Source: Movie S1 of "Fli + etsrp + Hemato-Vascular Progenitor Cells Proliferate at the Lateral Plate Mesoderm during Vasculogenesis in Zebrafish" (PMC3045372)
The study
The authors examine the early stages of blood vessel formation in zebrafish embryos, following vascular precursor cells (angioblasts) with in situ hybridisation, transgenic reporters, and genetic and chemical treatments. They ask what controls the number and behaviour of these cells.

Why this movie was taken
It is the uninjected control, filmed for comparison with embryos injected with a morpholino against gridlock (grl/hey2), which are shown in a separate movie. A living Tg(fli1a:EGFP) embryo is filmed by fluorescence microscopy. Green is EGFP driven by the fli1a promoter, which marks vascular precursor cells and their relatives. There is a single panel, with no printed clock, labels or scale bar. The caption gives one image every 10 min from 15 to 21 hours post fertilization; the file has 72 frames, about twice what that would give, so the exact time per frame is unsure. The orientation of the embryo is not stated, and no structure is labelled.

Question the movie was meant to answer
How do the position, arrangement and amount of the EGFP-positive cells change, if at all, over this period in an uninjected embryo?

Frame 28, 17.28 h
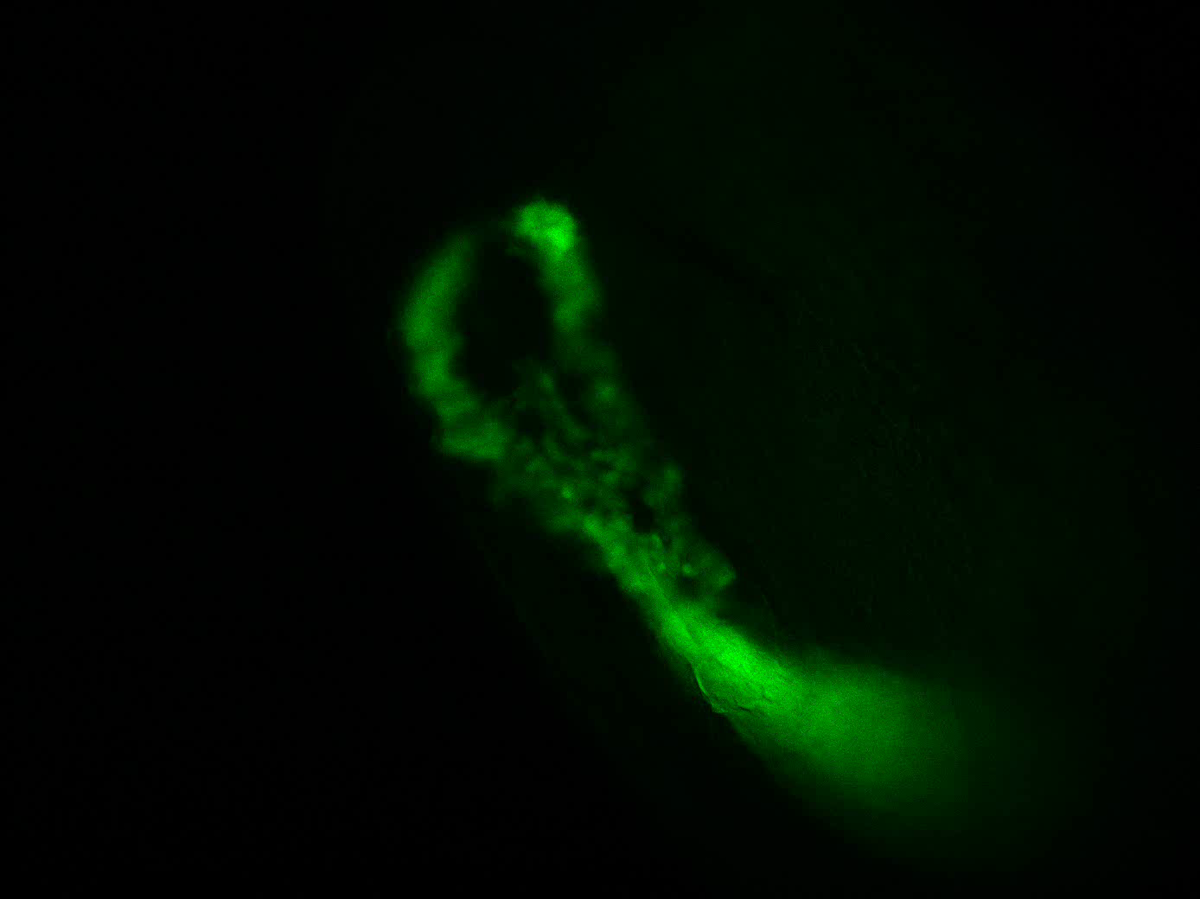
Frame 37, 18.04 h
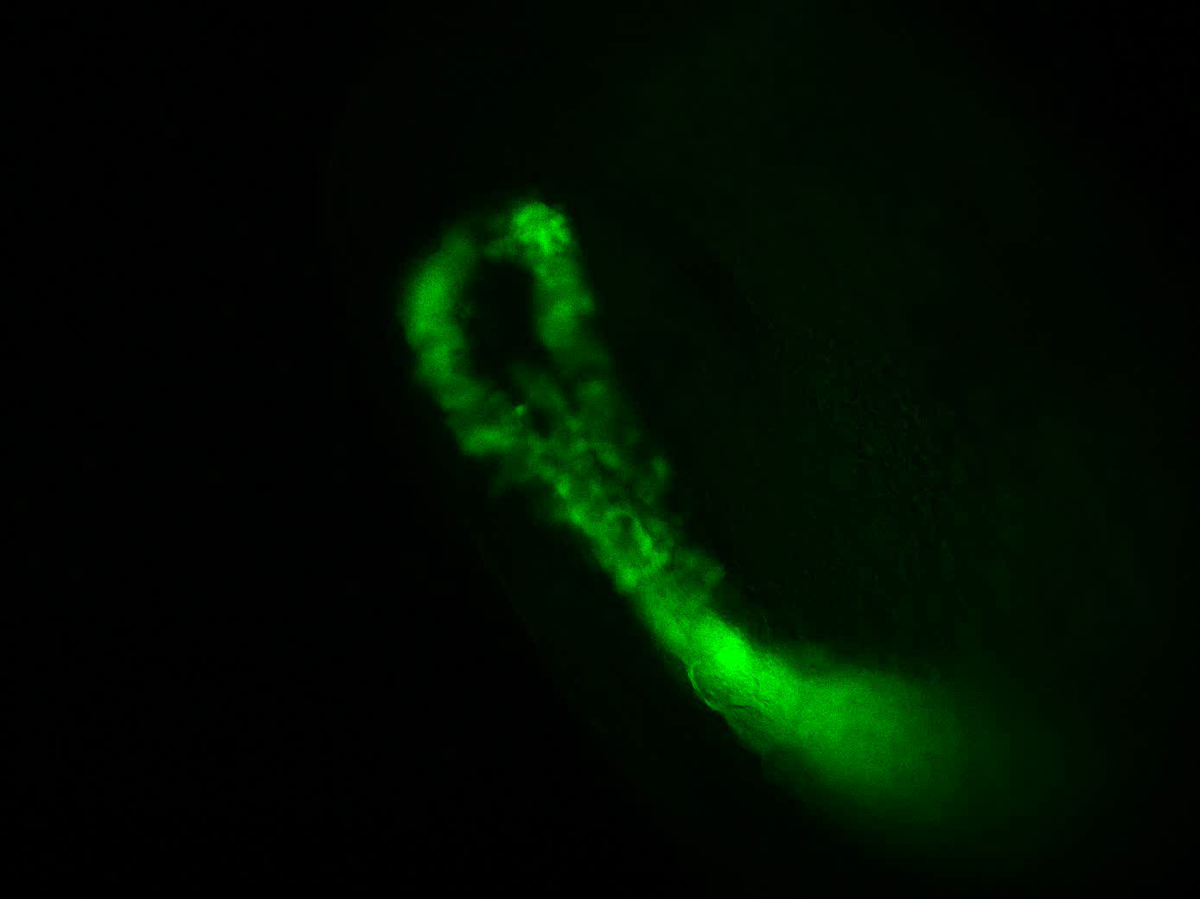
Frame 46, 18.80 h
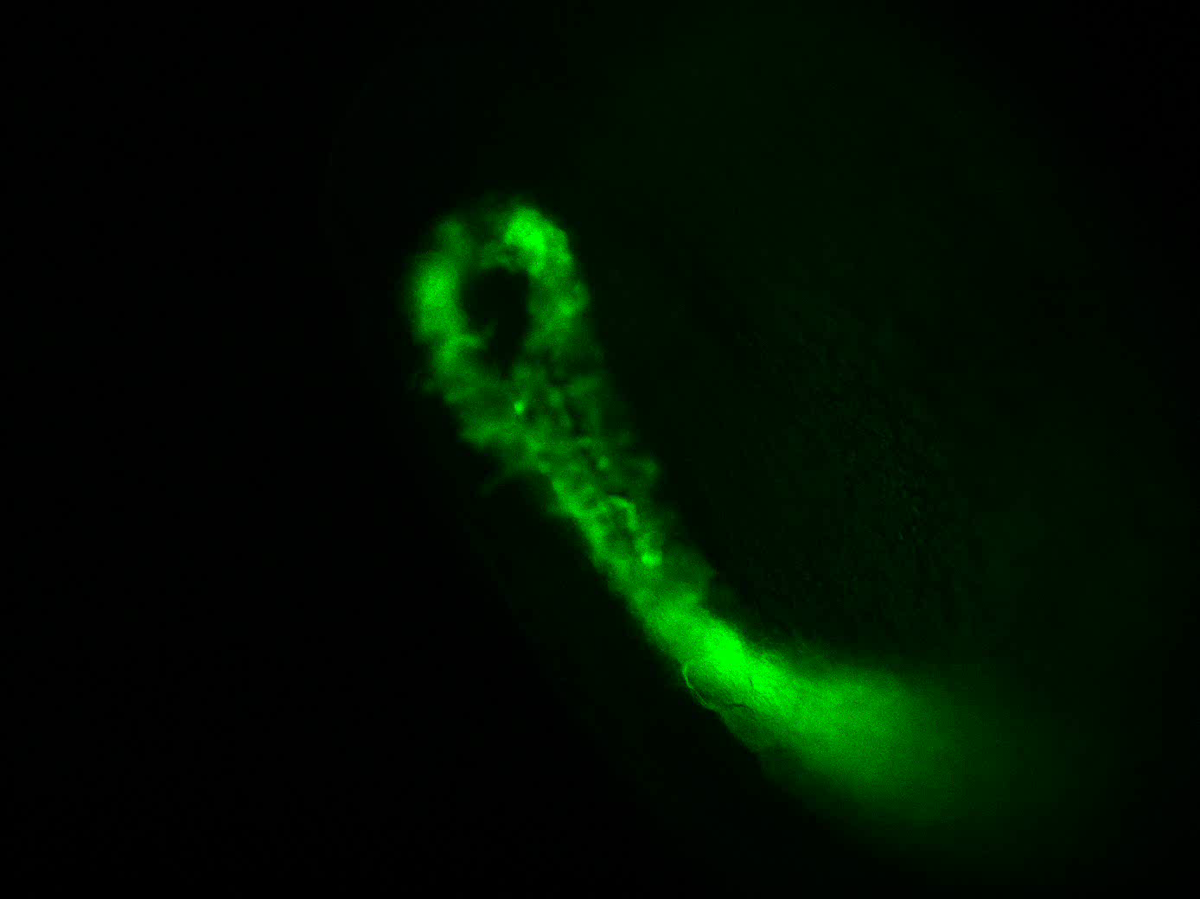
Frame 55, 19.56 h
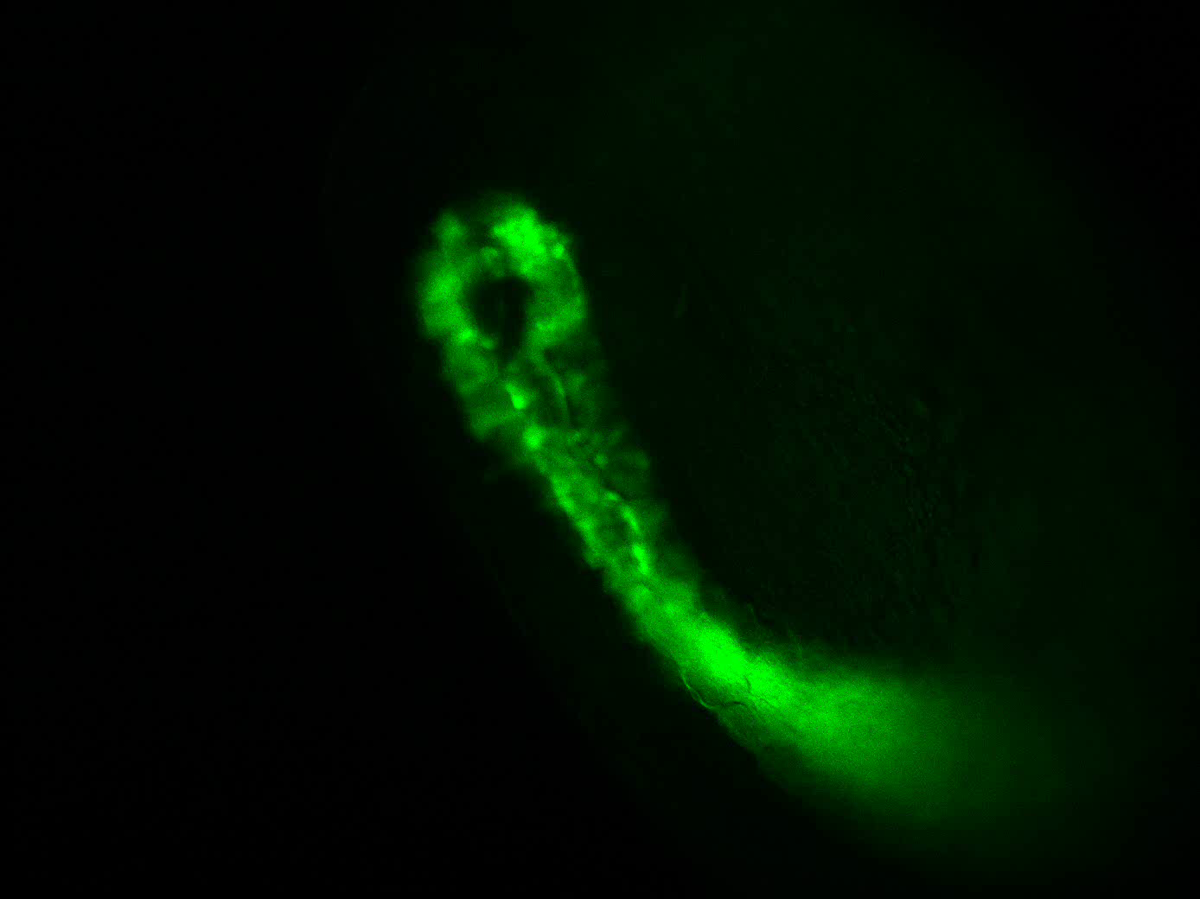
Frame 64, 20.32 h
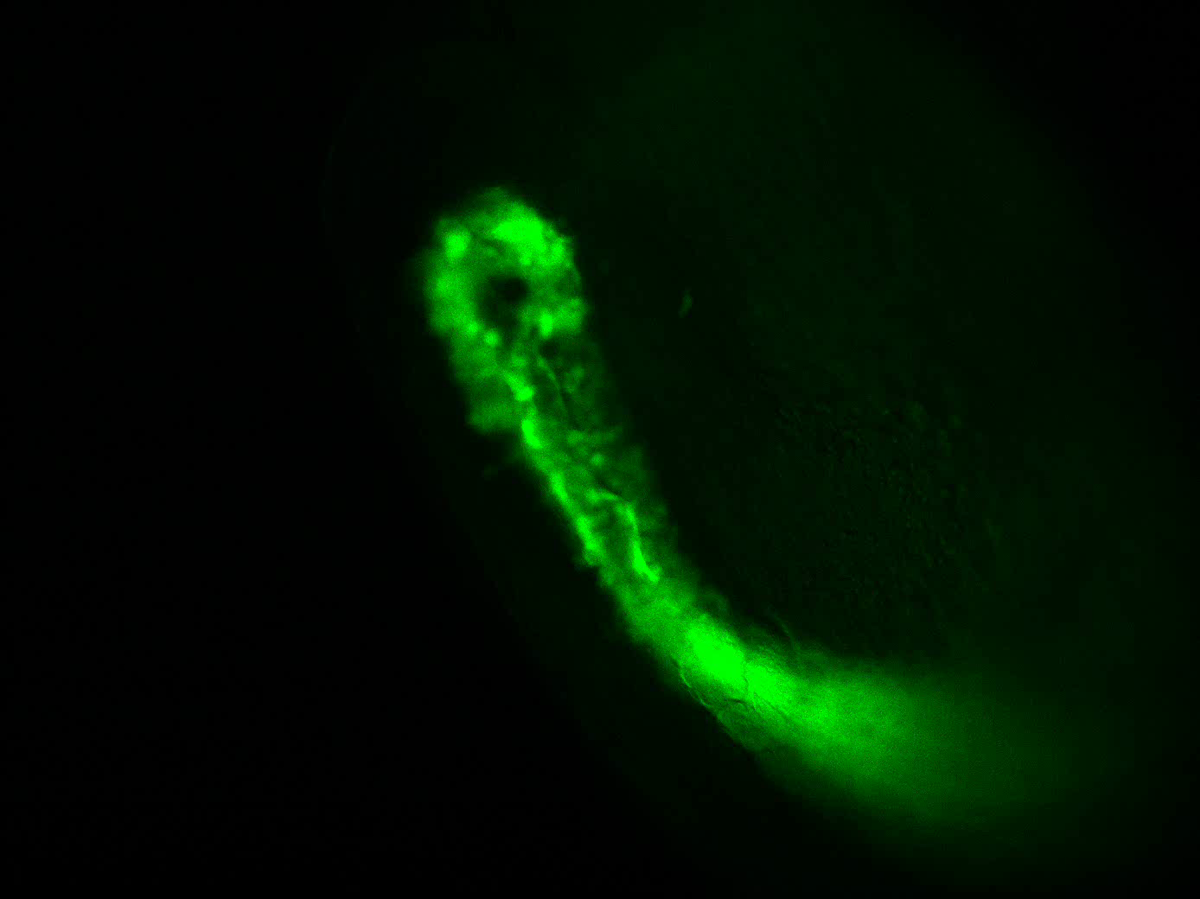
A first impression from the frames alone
Free ends join directly and encircle a territory that closes last. Seen: the ends bridge at about 18.0-18.4 h, while the oval behind them is still open. The oval then rounds up and shrinks from its narrow end and sides until about 20.3 h. A simple zipper running from the broad domain to the free ends would close the ends last, after the oval. Inference: a midline tissue may act as an obstacle that cells go around, or the free ends may have their own attractive cue. Orientation is unproven, so the tissue cannot be named.

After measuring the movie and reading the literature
Vessel precursors ring the tail before filling it
In one normal embryo the free ends of the two rows of vessel-forming cells appear to join each other, probably behind the tail bud, and so enclose a dark oval that fills in last, much like the arch-then-cluster pattern the same paper shows in stained embryos.

This rests on one normal embryo filmed in one plane, so contact in depth, the identity of the enclosed tissue and the cause of the pattern cannot be tested here.

Two green bands lie apart at one end and run together at the other. A simple zipper starting from the merged end would bring the free ends together last. Instead a strand crosses between the free ends at about frames 38-40 while a large oval behind them is still dark. Relative to the bands, which corrects for the 2.4-fold brightening, the bridge rises from 0.05-0.09 to 0.29 at frame 40 and 0.41 at frame 49. I repeated the measurement along 20 shifted axes. The tip closed before the oval in 20 of 20 at levels of 0.20, 0.25 and 0.30 and in 19 of 20 at 0.35, but at 0.5 the order fails, because neither closes by the end. The time of bridging moves with the level, from frame 34 to 60. The trunk, by its median, always comes first, so the trunk wave is real and it is only the final stretch that breaks the zipper. The oval's two edges meet at about frame 67; a faint hole and a small trunk gap remain to the end.

Is the bridge made by movement or by an arch lighting up? The front of the right-hand signal, scaled to its own peak, advances steadily across the gap in frames 1-45, which favours movement, mainly from one side. Some lighting-up is still likely, because etsrp staining shows a closed arch at 12-14 somites.

The first reader could not name the tissue. Fig. 3B places this embryo beside the morphant with the free ends on the tail side, and Fig. 1D shows an arch around the tail, then a narrowing loop, then a cluster at the tip. A head reading fits poorly, since the head bridge comes early and splits. Against the tail reading, the lobe beyond the ring hardly lengthens. The morphant movie shows a similar dark tail patch but cannot time the bridge.

So the observation stands in projection. That cells enclose a territory is supported; that it is an obstacle, or that the ends follow their own cue, is untested. Somite shape change and Elabela explain the trunk wave; tailbud endothelium and Kupffer's vesicle cells are candidates in the tail. The paper already displays the sequence in fixed embryos, without pointing out the order in this movie. Imaging several tails in depth with notochord and tail-bud markers would settle it.

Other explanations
1. A pre-existing arch that mainly lights up (EGFP delay or focus): 0.3 as a major contributor. For: ISH arch at 12-14 som. Against: the right-hand front, scaled to its own peak, advances from 47 to 11 across the gap in frames 1-45, and visible outgrowths move; in-place brightening alone would not shift it, though blur from a saturating peak could add a little.
2. Projection overlap without contact: 0.2. For: widefield, oblique view. Against: a strand spans the gap and persists. Not excluded.
3. Head or heart field: 0.1. For: the lobe does not lengthen. Against: the head bridge is present at 4-8 som and splits into patches by 14 som, the reverse of the movie.
4. Obstacle that cells go around (notochord, tail bud, Kupffer's vesicle remnant): 0.25 as a partial cause, untested. PMC12211557 shows vesicle cells collapsing and migrating in the tail bud.
5. A separate attractive cue at the free ends: 0.1, untested. Elabela from the notochord guides trunk cells (PMC4468421).
6. Newly lit tailbud-derived endothelium: 0.15. Such cells appear in the posteriormost region at 18.5 hpf in mutants (PMC7719722).
7. Threshold or saturation artefact: 0.1. The order holds in 79 of 80 runs at levels 0.20-0.35, but fails at 0.5.

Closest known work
Nearest: PMC3045372 (source, opened): the same tissue and the arch-then-cluster sequence in etsrp ISH; differs in being fixed embryos, earlier arch. What is left as new is the live order in one embryo: trunk mostly, then tip, then oval.
PMC8863375 (opened, passages): live anterior-to-posterior midline migration, driven by somite shape change; the same trunk wave, no tail loop in the passages read.
PMC4468421 (opened, passages): fli1a:EGFP movies at 12.5-16 hpf, Elabela as guide; no tail loop in the passages read.
PMC7719722 (opened, passages): tailbud-derived endothelial cells by 18.5 hpf in avascular mutants; no ring in the passages read.
PMC12211557 (opened, passages): Kupffer's vesicle cells in the tail bud; no vessel data in the passages read.
Gering et al. known only from the source legend; not opened.

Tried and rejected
Fixed grey threshold, avoided because brightness rises 2.4-fold. Head or cardiac reading, unlikely against Fig. 1A. Lengthening of the lobe as proof of a tail, sought and not found. A single bridging time, rejected because it shifts from frame 34 to 60 with the level chosen. Timing the far end in S2, impossible because the field cuts it. Literature searches for a live tail ring, nothing closer.

